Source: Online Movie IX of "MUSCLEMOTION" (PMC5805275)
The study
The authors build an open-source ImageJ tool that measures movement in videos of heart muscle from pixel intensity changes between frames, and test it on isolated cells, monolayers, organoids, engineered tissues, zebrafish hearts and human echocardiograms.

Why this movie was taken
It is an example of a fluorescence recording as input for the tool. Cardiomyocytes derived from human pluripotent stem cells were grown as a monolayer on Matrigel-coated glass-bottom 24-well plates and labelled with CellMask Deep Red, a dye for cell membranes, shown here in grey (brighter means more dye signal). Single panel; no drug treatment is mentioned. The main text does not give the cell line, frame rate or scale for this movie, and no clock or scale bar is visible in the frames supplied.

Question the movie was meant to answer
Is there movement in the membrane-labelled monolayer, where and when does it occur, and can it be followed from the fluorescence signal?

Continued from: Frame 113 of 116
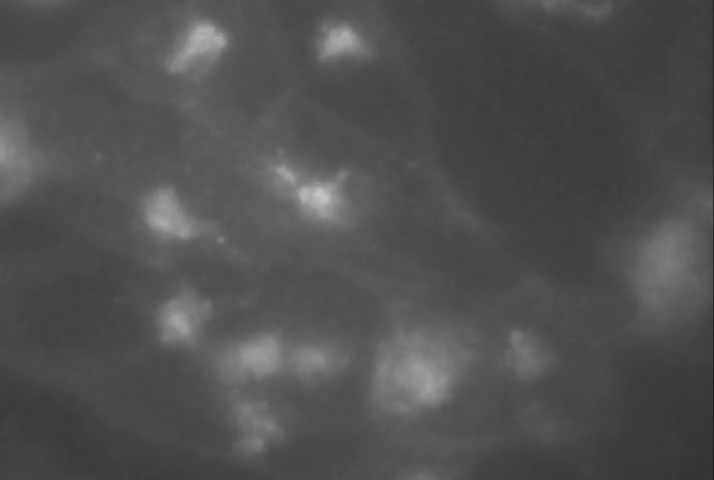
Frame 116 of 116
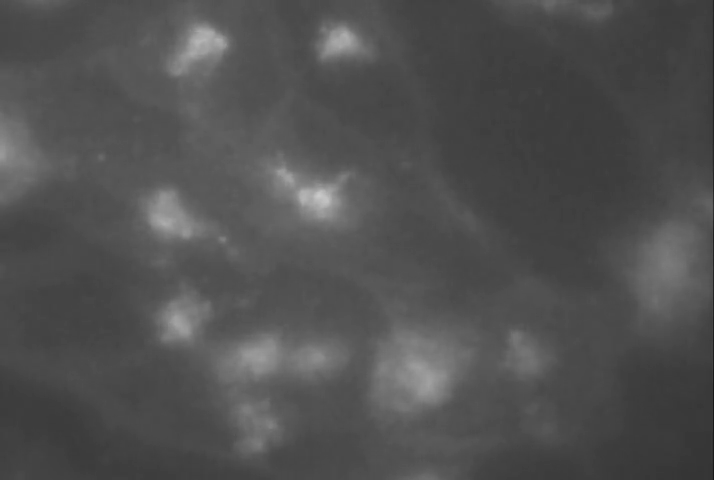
The fifth beat reaches its slowing, near-peak phase as the recording ends. The left cluster's tip speck creeps inward by another 0.3% or so of the field width, mostly by frame 115, and the fainter outer speck by about 0.4%. The lower end of the upper-left cluster also moves centrally, and the far-right cluster advances by about 0.3%, to just over 0.9%. The branched cluster hardly advances but slides by about 0.2% away from the upper clusters. On its other side the small speck is still drawn inward, by about 0.9%, and the nearby membrane band shifts slightly the same way and becomes better defined. Myosin is probably still drawing in both flanks, with their opposing pulls nearly balanced at the branched cluster.

No clear recoil is visible, so the peak is not confirmed, though its timing fits the 25-frame spacing. Across five beats, membrane displacement reveals a regular and repeatable contraction that spans the field but differs in size and direction from place to place. It cannot establish force, calcium timing or whether the quiet upper-middle and lower-right regions were excited, and without a frame rate the beat rate remains unknown.

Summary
The sheet of cardiomyocytes beats regularly, and its stained membrane is carried along as the cells shorten. In such cells generally, an action potential triggers calcium entry and release, myosin pulls on actin, and junctions pass excitation and force to neighbors; calcium removal then permits elastic recoil. The dye shows only the displacement.

The sheet rests until frame 10, then beats five times, with motion starting at frames 11, 36, 61, 86 and 111. Shortening slows toward peaks near frames 15, 40, 65 and 91; the fifth appears to near its peak at frame 116, without clear recoil. Each time the left cluster's tip speck moves inward by about 1.3% of the field width, the speck beyond the branched cluster moves about as far from the opposite side, and the far-right cluster moves nearly 1% along a different line. The branched cluster between the flanks moves inward by only about 0.3%, then swings sideways and out past its resting place before settling. Relaxation takes longer than shortening, and a pause follows. Displacement and timing stay similar, so pacing is steady and contraction shows no visible weakening.

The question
The movie answers the question clearly for the presence and timing of movement, and reasonably well for its location. Membrane moves in five episodes about 25 frames apart; rest (frames 1–10, 27–35, 53–60, 79–85, 104–109) contrasts with shortening near frames 15, 40, 65, 91 and 116. Positions return to nearly the same place after each beat, which excludes steady drift. Movement spans the field: the left, upper-left and far-right clusters and the speck beyond the branched cluster all shift by about 0.8–1.3%, in different directions, most lower clusters by about 0.4%, and the lower-right cluster least. The bright clusters, even blurred ones, make it trackable, but weakly stained areas give little information. Force, calcium and excitation are not measured, and beat rate needs a frame rate.

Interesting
First, the branched cluster returns before its surroundings in all four completed beats and travels a loop (for example frames 37–53 and 87–104), whereas the left cluster nearly retraces its path. The loop is well supported; its cause is not. It may sit where opposing tensions nearly balance and report their difference. In similar sheets on rigid surfaces, neighboring regions contract out of step despite matching action potentials, and a model attributes this to cell-to-cell differences in force (PMC9299844). Cutting one flank with a laser should make the cluster jump toward the other.

Second, the speck beyond the branched cluster gathers its shift about a frame later than the left cluster and returns one to two frames earlier. The order repeats in each beat, but the differences are close to the sampling interval and one speck is a small sample. Simultaneous calcium imaging and traction force microscopy would help tell earlier loss of force from stiffer attachment.

Third, the far-right cluster moves nearly as far as the left one but roughly at right angles to it, and is among the last to relax, while the lower-right cluster hardly moves. Myofibril direction probably differs between cells, and the quiet region may be non-myocytes, firmly anchored cells, or cells pulled equally from both sides. Sarcomere and troponin labeling of the same field, with voltage imaging, would distinguish these.

